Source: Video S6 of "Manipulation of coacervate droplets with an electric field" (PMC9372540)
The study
The authors make droplets (complex coacervates) by mixing two oppositely charged molecules, the polycation PDDA and ATP, transfer the dense phase to deionized water and vortex it into a suspension of droplets. They then test how single droplets and groups of droplets respond to low-voltage electric fields. No cells are present; the droplets are studied partly as models of membraneless compartments.

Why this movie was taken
It is the field-off part of a pair of recordings. Droplets in water, settled at the bottom of a chamber between two copper electrodes, were first exposed to an alternating (square-wave) field, given as 35.7 V/cm at 100 kHz in the matching figure, so filming starts from droplets already assembled into chains. The field is then turned off; the exact switching moment is not marked in the frames. Confocal images were binarized for clarity: droplets are black, surrounding liquid is white, and grey levels carry no information. The dye used here is not stated. Single panel; printed clock 00:00 to 10:44 min, 305 frames, about 2 s apart if evenly spaced. Scale bar 25 µm.

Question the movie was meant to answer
What happens to the arrangement of droplets of different sizes once the field is off, and over what time?

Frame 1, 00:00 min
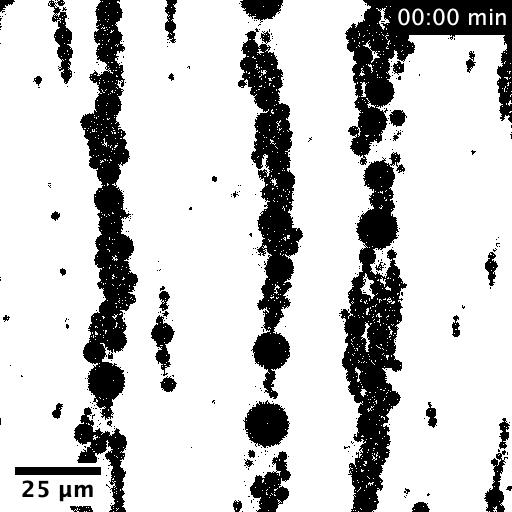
The system is a suspension of PDDA/ATP coacervates: liquid compartments held together by attraction between polycation and nucleotide, with no membrane and no metabolism to drive motion. Under an alternating field, each droplet and its surrounding ions polarize, and the induced dipoles attract end to end along the field while repelling side by side. That competition should gather droplets into chains parallel to the field.

The droplets are in that state now. Three thick columns, roughly 30 to 50 µm apart, hold most of the material, with short strings and a few isolated small droplets between them. The columns mix sizes, from droplets of a micrometre or two to ones about 12 µm across, and are often several droplets wide, as expected when neighbouring chains bundle. The large droplets remain round and individually recognizable, so alignment has not merged everything into continuous liquid, although binarization can hide narrow gaps between neighbours.

Turning the field off removes the induced attraction, leaving Brownian motion, gravity, any surface-charge repulsion and residual flow. The experiment asks whether contact alone preserves the chains. If thermal motion dominates, small droplets should probably escape first, because diffusivity falls with radius. Nothing in this single frame shows whether release has begun.

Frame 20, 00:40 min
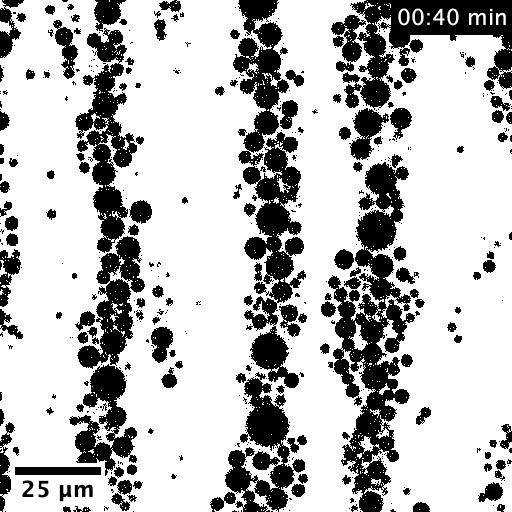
The assembly is coming apart, which suggests the field is already off and that contact alone does not bind these droplets. Loosening is visible within about 6 s, is fastest over the first 20 s or so, then slows. The crowded part of one thick column widens from roughly 17 to 27 µm as white gaps open between neighbours, and a short string separates into three droplets. The droplets stay round and mostly distinct, with no clear fusion.

Escape is not limited to the smallest droplets: many about 4 to 6 µm across also move outward, while those of 10 to 12 µm shift by only about a micrometre and still mark the old chain axes. Diffusion probably contributes, but this rapid collective spread also suggests repulsion or settling. Droplets appear beside columns and between the giants, where few were visible before, so the chains were probably stacked in depth and are now sinking into the imaged plane. Residual flow could also contribute.

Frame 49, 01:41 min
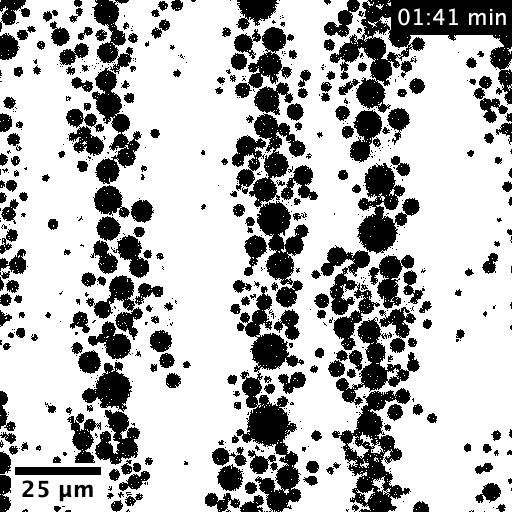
The released chains keep expanding, now more slowly, and independent thermal wandering does not fully explain it. Droplets 4 to 15 µm from each column axis drift outward by about 1 to 2 µm on average during this minute, on both sides of all three columns; independent random steps would average to zero. The crowded interior is probably pushing them out, by excluded volume or surface-charge repulsion, and droplets still settling from the stack would add to it. The middle column widens from roughly 19 to 26 µm along its densest stretch, whereas the crowded part of its right-hand neighbour gains only about 5 µm.

Thermal motion is superimposed on this push. Droplets of 4 to 6 µm move by about 1.7 µm per axis, where a 4 µm droplet in free water should wander about 3 to 4 µm, so drag near the floor already shows. Most giants move under a micrometre, but one in the left column shifts about 2 µm along with a neighbour, hinting at slight local flow or crowding.

Droplets that were touching part without visible fusion, so adhesion between them remains weak. Dense speckled patches low in the right-hand column may be droplets still overlapping in depth; continued settling could therefore still contribute to the spread.

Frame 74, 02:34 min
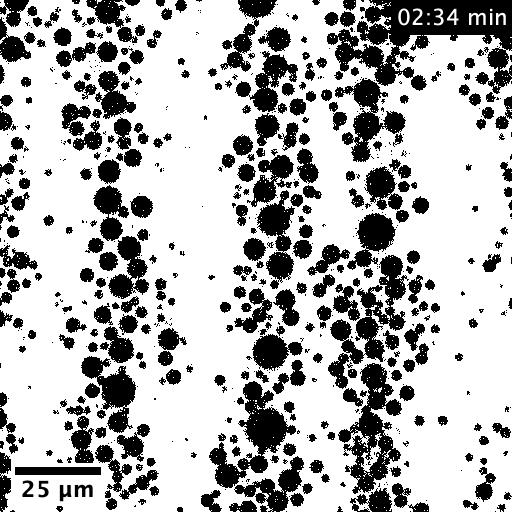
Crowding and thermal motion together keep eroding the columns, and material from neighbouring chains now begins to mix. Small and mid-sized droplets from the middle and right columns meet in the narrow lane between them, nearly bridging it at two heights. They spread from both sides of the columns, which argues against one uniform current. Yet the spread is still biased: flank droplets move outward by about 0.5 to 1 µm on average on every side, more than independent diffusion would give, so the packed interior probably still pushes on them. The wider lane to the left stays almost empty, so dispersal is still local.

The giants keep the old axes visible: most shift by a micrometre or less, against about 2 to 3 µm for several edge droplets of 4 to 6 µm. Diffusion alone predicts only a modest size difference, because typical displacement falls with the square root of radius. Edge droplets probably also gain from open water on one side, whereas many giants are flanked by neighbours.

The crowded midsection of the right column opens into more separate droplets, without clear fusion or growth of the giants. Its lower speckled patch persists, so overlap in depth there may not be fully resolved.

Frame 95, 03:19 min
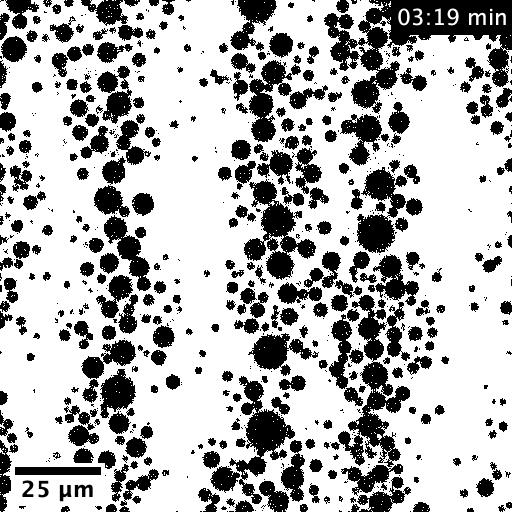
The middle and right columns are losing their separation as released droplets wander by thermal motion and the crowded columns still relax outward. The narrow lane between them is now bridged by a loose band of distinct droplets along its middle stretch. One droplet of about 4 µm leaves the middle column and moves steadily about 5 µm into the lane. Droplets of this size typically move only about 1 to 1.5 µm per axis in this time, so crowding, weak repulsion or local flow probably helped.

Other edge droplets move back: some beside the left and right columns shift about 2 µm inward, so individual paths are largely random. On average, though, droplets still move outward by roughly 0.3 to 0.6 µm on five of the six column flanks, less than before; only the left column's outer side shows no net spread. The outward push is therefore weakening as the columns open. A few small droplets now enter the wide lane, but it remains sparse.

Most giants again move about a micrometre or less and keep their sizes, so neither fusion nor ripening is visible. The lower speckled patch persists, so settling there is slow or depth overlap is not its only cause.

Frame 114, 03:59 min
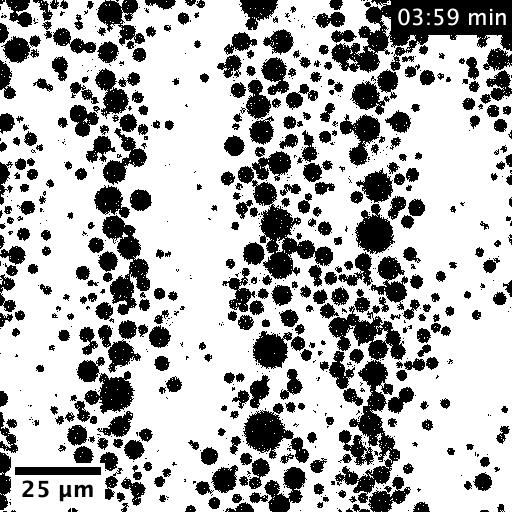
Thermal wandering continues to blur the columns, and mixing now begins on the outer side of the right column too. Near its upper end, a few small droplets loosely link it to the cluster beyond. Farther down, droplets approach each other across that gap, leaving about 7 µm of clear space where there had been roughly 10 µm. The wide lane to the left remains sparse.

Some mid-sized edge droplets move about 2 µm outward, but one of about 5 to 6 µm in the lane between the middle and right columns drifts back some 2.5 µm and comes to rest close to a middle-column droplet without fusing. Such reversals fit diffusion better than lasting repulsion.

The giants move at most about 1 µm, whereas a 10 µm droplet in free water should wander nearly 2 µm per axis in 40 s. Drag from the nearby floor, probably strongest for heavy droplets resting closest to it, could explain the shortfall. The lower speckled patch persists.

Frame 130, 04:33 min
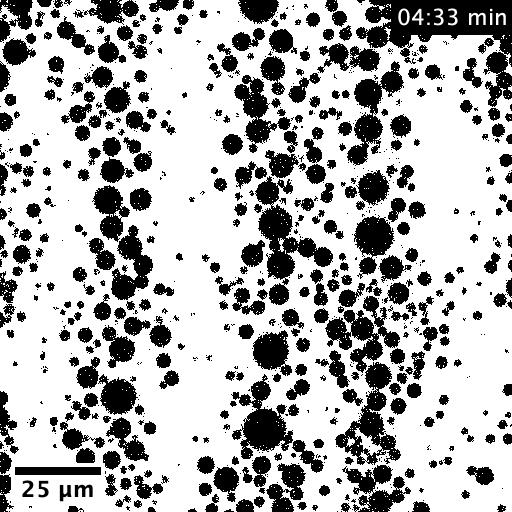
Thermal motion continues to fray the columns without remodelling them, and erosion now shows along the right column's outer flank. Several small and mid-sized droplets there sit about 2 to 2.5 µm farther out than 34 s ago, and a few small ones from the middle column have entered the wide lane, one apparently by 4 to 5 µm. The giants still move only about 1 µm and hold the old axes.

Contact is not uniformly short-lived: three droplets of about 4 to 5 µm remain in a near-touching row beside the middle column's giants throughout, without merging. Crowding could cage them, but one end faces fairly open space, so weak adhesion or slow diffusion near the floor is also possible. Their stable outlines suggest a barrier to fusion. In other work, PDDA/ATP droplets sheared into deionized water resist fusion mainly through a proposed thin skin of crosslinked PDDA and ATP; surface charge alone did not explain it [PMC11338219].

The earlier reading of speckled patches as overlap in depth is less secure: a droplet of about 8 µm turns speckled and then solid again within seconds, so speckle may reflect signal or focus near the binarization threshold.

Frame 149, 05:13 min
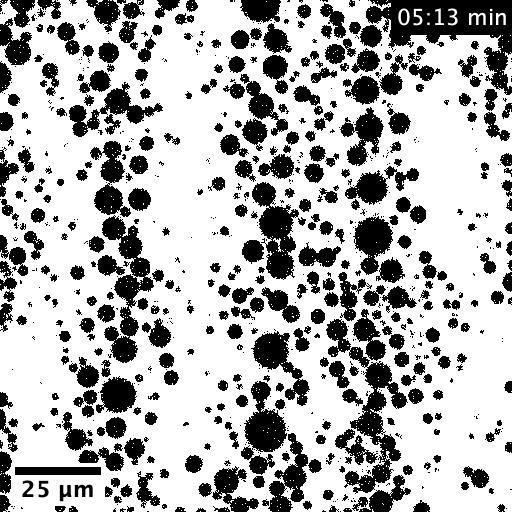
Thermal motion keeps loosening the columns, and it now undoes a contact that might have suggested adhesion. The row of three droplets beside the middle column's giants holds until about 04:52, then opens at its inner end: the centres there move from about 5 to 6.5 µm apart, while the outer two still nearly touch. The break leaves no visible fusion, so that contact was reversible. The remaining pair may be weakly attached or simply slow to diffuse apart near the floor.

Erosion continues at the outer flanks. A small-to-mid-sized droplet leaves the right column's outer side by about 4 µm, and two on the middle column's left edge move about 3.5 µm into the wide lane. A more isolated droplet of about 5 µm beyond the right column instead drifts about 1.5 µm inward, so no shared current is evident. The giants move by less than about 1 µm and keep their sizes, probably held back by drag near the floor, so the old axes remain legible.

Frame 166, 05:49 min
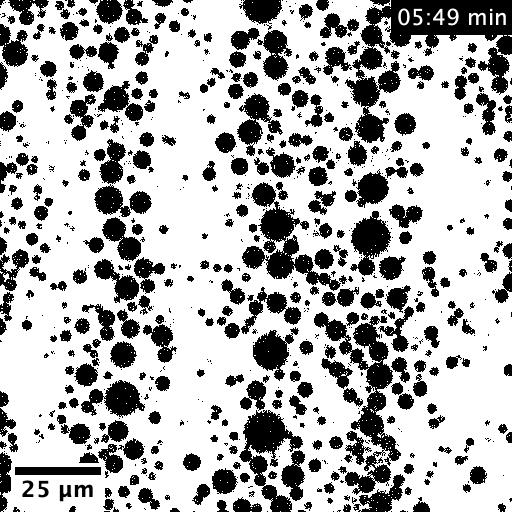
Thermal motion is still working on the columns without redrawing them, and a droplet that lost one contact now finds another. The inner droplet of the pair left beside the middle column does not rejoin its former row-mate; it moves toward a larger droplet of about 8 µm that it had not been touching, closing the centre-to-centre distance from about 8.5 to 7 µm by roughly 05:43. The pair itself then opens slightly, by about half a micrometre. Contacts lost and made with changing partners, without fusion, suggest that these droplets bind weakly, if at all, and that chance encounters among neighbours explain much of the lingering contact.

A droplet of about 4 µm shifts nearly 4 µm obliquely outward along the wide lane's edge, while one beside the lower left column moves about 2 µm inward, so the directions remain mixed. The largest droplets in the middle and right columns barely move. In the lower left column, however, three large droplets shift gradually by about 1 to 1.5 µm in roughly the same direction along the axis. Coupling through the liquid or weak local flow could cause this; chance is also possible.

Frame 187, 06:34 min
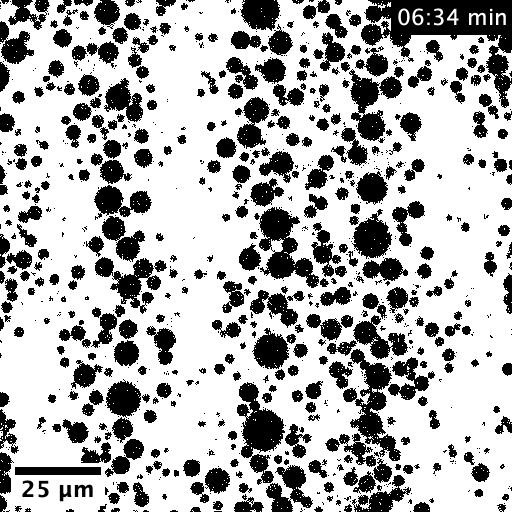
Thermal motion is still dispersing the columns, and for small droplets their persistence after more than six minutes needs no adhesion between droplets: even in free water, a 4 µm droplet would typically take about 20 minutes to diffuse across the roughly 16 µm wide lane. Here such droplets diffuse about seven times more slowly than in free water, presumably because of the nearby floor and their neighbours, so crossing should take hours. That lane remains sparse, holding mainly small droplets.

Some large droplets are slower than drag readily explains. Two in the middle column, about 8 and 10 µm across, have stayed within about half a micrometre of their places since before two minutes, so sticking to the floor is likely.

Contacts keep changing partners. Beside the middle column, the outer droplet of the lingering pair edges away, opening their centre spacing from about 6 to 6.5 µm, while its partner stays by its large neighbour. In the right column, two droplets below the largest giant close from roughly 7 to 6 µm and now nearly touch without merging.

Mid-sized droplets still wander: one of about 7 µm low in the middle column moves some 2 µm outward. The giants shift by only about half a micrometre. The lower left column's shared axial drift does not continue.

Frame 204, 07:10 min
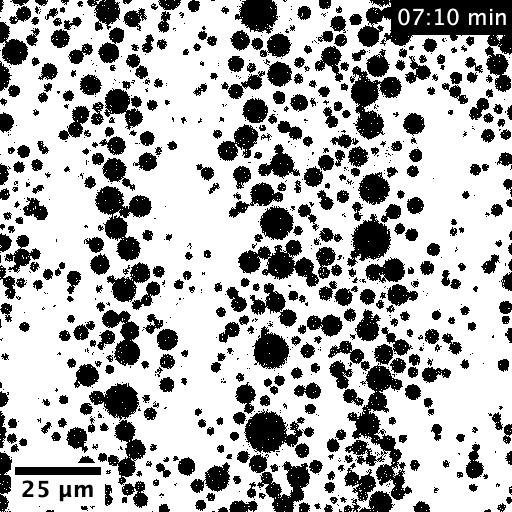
Thermal motion continues to rearrange the droplets without erasing the columns, and one encounter shows how brief a contact can be. On the right column's outer flank, two droplets of nearly 4 µm close from about 5.4 to 3.7 µm between centres, almost touch for 10 to 15 s, then separate to about 5.7 µm with no visible fusion. Those shifts fit diffusion slowed by the floor and give no sign of strong adhesion.

Two larger droplets below the biggest giant instead stay nearly touching, about 6 µm between centres, for the whole 36 s. Neighbours may cage them, or they may simply diffuse more slowly, though weak attraction is not excluded. Another close pair, on the lower left column's inner side, opens from about 5.3 to 6.5 µm.

Most of the biggest giants again move under a micrometre, but two droplets of about 7 µm, in the left and middle columns, shift some 2 µm in different directions. Mid-sized members of the columns are therefore still mobile, with no shared current evident.

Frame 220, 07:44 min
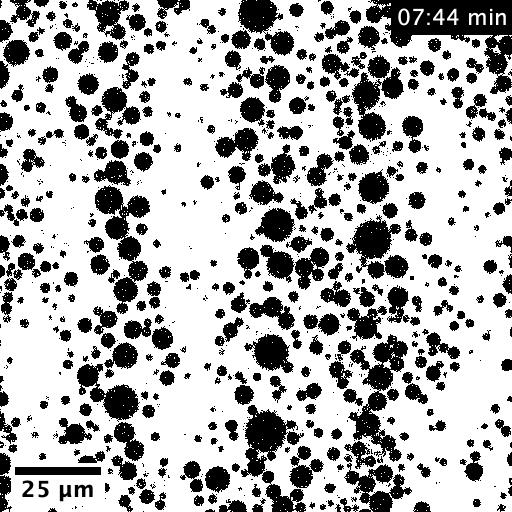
Thermal motion still shuffles the droplets individually, and two neighbours of about 4 µm on the right column's outer flank show this well. One moves nearly 4 µm obliquely inward while the other, initially farther in, moves about 3 µm outward, so they exchange places across the column's edge. Both also shift the same way along the column, so weak local flow is possible, but their opposite sideways motion argues against a current sweeping droplets out. Both steps are plausible for diffusion, though on the large side so near the floor.

Contacts also form by drift: a droplet of 5 to 6 µm beside the middle column moves about 1.8 µm inward and closes on a similar neighbour from about 7 to 5.3 µm between centres, with no visible fusion. The near-touching pair below the biggest giant opens slightly, then returns to about 6 µm, which fits caging, slow diffusion or weak attraction.

The largest giants shift by about half a micrometre or less, and the wide lane stays sparse, so the old axes persist.

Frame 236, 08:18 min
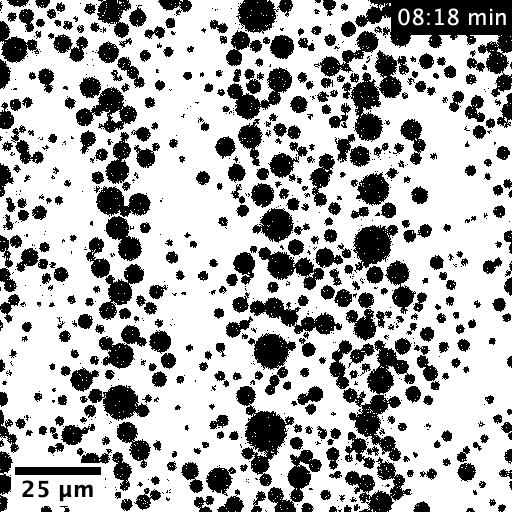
Thermal motion now brings droplets together as well as apart. Across the middle column and into the narrow lane on its right, about five droplets of 4 to 6 µm close into a nearly continuous bowed string, with the widest gap shrinking from about 7 to 5.6 µm between centres. The string runs across the old chain axes, so it does not look like a remnant of field alignment. Chance and crowding could produce it; weak attraction is possible, but the droplets remain distinct lobes and no fusion is visible.

The long-lived pair below the biggest giant gradually opens from about 6 to 6.7 µm, which weakens the case for firm adhesion. The giant and both members of this pair also move about 1 to 2 µm the same way along the axis. Free diffusion could account for that distance, but the shared direction suggests coupling through the liquid or weak flow; the giant has now crept about 4 µm this way since 00:40. Some middle-column giants barely move, but two of them have hardly shifted for minutes and are probably stuck to the floor, so they cannot tell whether the liquid around them flows.

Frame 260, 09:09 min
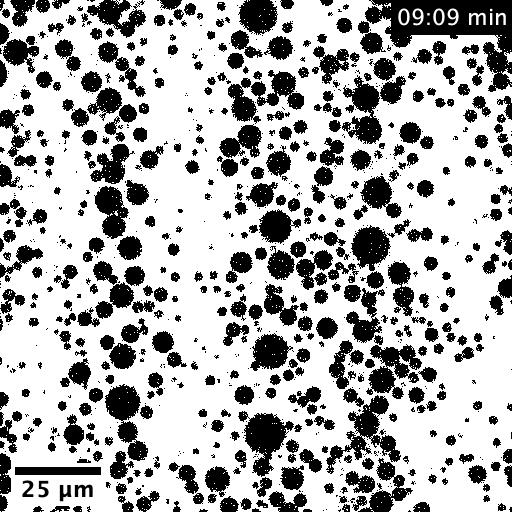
Thermal motion now loosens the bowed string across the middle column and the lane beside it, so it behaves more like a chance gathering than a bound chain. Within about 8 to 15 s an inner gap widens from roughly 5 to 7 µm between centres. It later narrows again while gaps on either side open by about a micrometre, and no fusion is visible. The long-lived pair below the biggest giant also separates a little further, from about 6.6 to 7 µm, so lasting adhesion looks less likely.

New encounters form elsewhere. On the middle column's outer side, two droplets of 5 to 6 µm move closer, from about 8 to 6 µm between centres. A droplet of about 4 µm travels roughly 4 µm farther into the wide lane, a large step for diffusion so near the floor.

Most of the largest giants shift by less than a micrometre. The biggest one adds only about half a micrometre along the axis, in the same direction as before, so its creep slows rather than reverses. The old axes remain legible.

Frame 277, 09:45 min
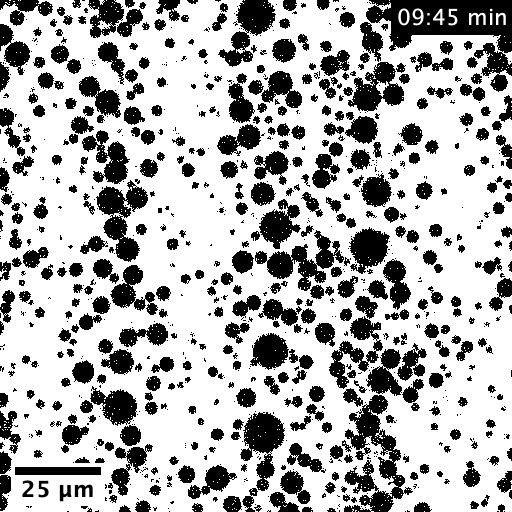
Thermal motion still moves most droplets independently, but the lower left column shows some coordination. Its giant and several neighbours of about 5 to 7 µm shift gradually by some 1 to 1.9 µm the same way along the axis, while the middle column's giants at that level hardly move. A droplet of about 6 µm on the left column's inner flank goes against them, moving nearly 3 µm obliquely inward. Much of this may be chance added to a slow common creep: since 01:41, about nine in ten mobile droplets larger than 6 µm have moved the same way along the axis, by 2 µm on average. Droplets that stay fixed meanwhile show that the view itself is not sliding. Weak flow or a slight tilt of the chamber could cause the creep.

The long-lived pair below the biggest giant is now changing partners. Its smaller member, about 5 µm across, moves nearly 3 µm away from the giant, opening its spacing from the larger member to about 7.4 µm and closing on a third droplet of about 6 µm, from roughly 10 to 6.5 µm, without visible fusion. The larger member in turn sits near that third droplet, at about 6.8 µm, so the three form a loose triangle. The wide lane stays sparse, and the old axes persist.

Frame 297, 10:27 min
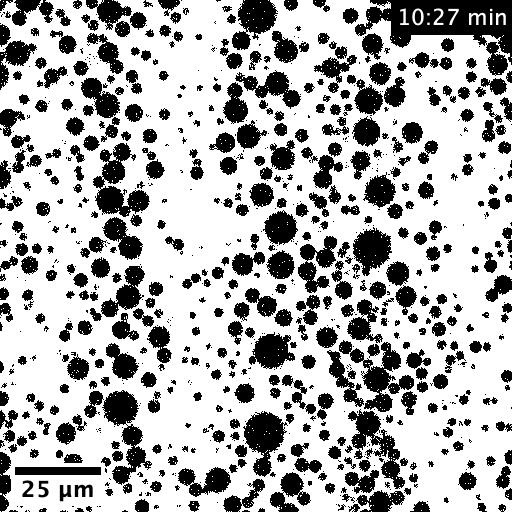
Thermal motion is again undoing contacts it recently made. Below the biggest giant, the droplet of about 5 µm that had left its old pair to join a third droplet of about 6 µm stays near it until about 10:06, then their centres separate from roughly 7 to 8.5 µm with no visible fusion. Its distance from its original partner stays near 7.5 µm. Beyond the right column, an unequal pair closes, opens and closes again between about 4.5 and 6 µm. Neither encounter shows lasting adhesion.

The separation comes mainly from the third droplet moving about 2 µm outward. The biggest giant and the original partner shift about 1 µm the same way, and a middle-column giant at similar height 1 to 1.5 µm. Two middle-column droplets slightly lower move about 2 µm in the opposite direction, so within this interval individual motion hides any common drift.

The lower left giant's axial shift does not continue, while two outer neighbours move nearly 2 µm outward. After more than ten minutes, slow-moving giants still mark the axes and the wide lane stays sparse: contacts break far sooner than the overall pattern fades.

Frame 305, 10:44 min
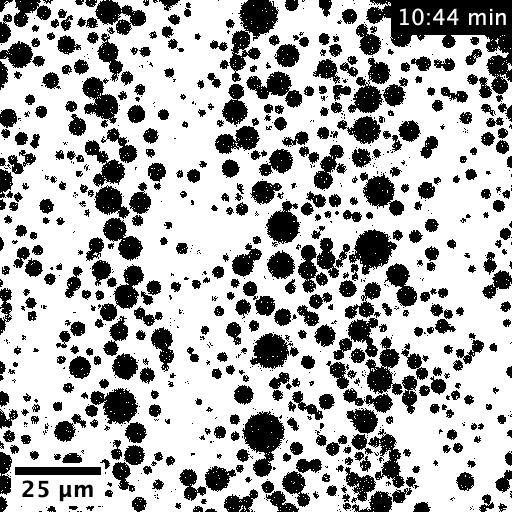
Thermal motion keeps exchanging neighbours to the end of the recording. Below the biggest giant, the droplet of about 5 µm that began in the long-lived pair continues away from its recent partner, from about 8.5 to 10 µm between centres, and moves toward a similar droplet near the middle column, closing their spacing from about 10 to 7 µm. Each shifts by little more than a micrometre, plausible for diffusion over 17 s, and no fusion is visible. Its original partner is also left behind, at about 8.5 µm, so the most durable contact in this group was not permanent either.

The largest giants move by about half a micrometre or less, so they still mark the old axes, and the wide lane remains sparse. Removing the field therefore frees contacts within seconds, but more than ten minutes does not randomize the arrangement. Two things probably preserve that memory. Mobile droplets diffuse slowly: even in free water, a 10 µm droplet would typically need roughly 50 minutes to wander 16 µm, and here they are slower still. Others barely move at all: the 8 and 10 µm middle-column droplets have stayed within about half a micrometre since before two minutes, which suggests sticking to the floor. Complete dispersal lies beyond this movie.

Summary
PDDA/ATP coacervates are membraneless liquid droplets with no internal drive. In an alternating field, induced dipoles should attract end to end, and at 00:00 the droplets stand in dense mixed-size columns. Release is already visible within about 6 s and fastest over roughly the first 20 s. By 00:40, gaps separate many neighbours and a crowded column stretch has widened from about 17 to 27 µm. Loss of dipolar attraction explains the release. Settling from stacked layers probably adds to the spread: droplets in the imaged plane grow from about 21 to 26% of the field in 40 s, and in the study's levitation recording (Video S9) assemblies rise with the field on and sink with it off. Until about 03:20, flank droplets also move outward on average, so crowding or repulsion pushes them beyond random wandering. Slow, mostly uncoordinated motion follows, consistent with Brownian motion near the floor. Droplets from the middle and right columns bridge the narrow lane between them by 03:19. Contacts later form and break with changing partners, including a bowed string at 08:18 that loosens by 09:09. No clear fusion is seen. At 10:44 the columns are diffuse but recognizable, outlined by giants, and the wide lane is still sparse, although its droplet cover has about doubled to 9%.

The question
Once the field is off, contacts loosen within seconds, but the large-scale arrangement fades over more than ten minutes. Small and mid-sized droplets leave the column edges and fill the narrow lane (00:00, 00:40, 03:19, 10:44). Mobility falls with size: over about 40 s, droplets of 2 to 4 µm move roughly 1.5 µm per axis, those of 4 to 6 µm about 1 µm, and those above 8 µm about 0.4 µm. Many of the largest stay near the old axes, though not all: the lower left giant ends about 8 µm from its start and the biggest right-column giant about 6 µm. The movie answers clearly that the chains are reversible and loosen without clear fusion. It answers the size dependence and full timescale only partly, because the switch-off is unmarked, depth is hidden and recording ends before randomization.

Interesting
First, some droplets look pinned. One middle-column giant of about 10 µm ends within roughly 0.5 µm of its start, although free diffusion predicts about 7 µm per axis and floor drag alone should still allow a few. An 8 µm neighbour holds its place to about 0.1 µm (standard deviation) after 03:30, and a few droplets of only 5 to 6 µm are nearly as still. Adhesion to the floor is likely (fairly confident), so column memory is not just slow diffusion; related work coats the glass to stop such droplets wetting it [PMC11338219]. Tracking droplets on differently coated floors, with side-view imaging, would test this.

Second, liquid droplets touch repeatedly without visible fusion. In other work on PDDA/ATP droplets sheared into deionized water, a proposed skin of crosslinked PDDA and ATP blocks fusion, and charge repulsion alone does not explain it [PMC11338219]; the same barrier probably acts here (fairly confident, though binarization hides contacts). Repeating the movie with a few millimolar added salt, which restores fusion in that work, would test it.

Third, mobile droplets larger than 6 µm creep slowly the same way along the column axis, about 2 µm on average from 01:41 to the end, while pinned droplets rule out a sliding image. Weak flow or a tilted chamber could cause this (low confidence on which). Apart from it, neighbours move almost independently: displacements correlate only weakly within 8 µm and hardly at all farther apart, so shared shifts such as those in the lower left column may be largely chance. Tracer beads in a sealed, levelled chamber would separate these.

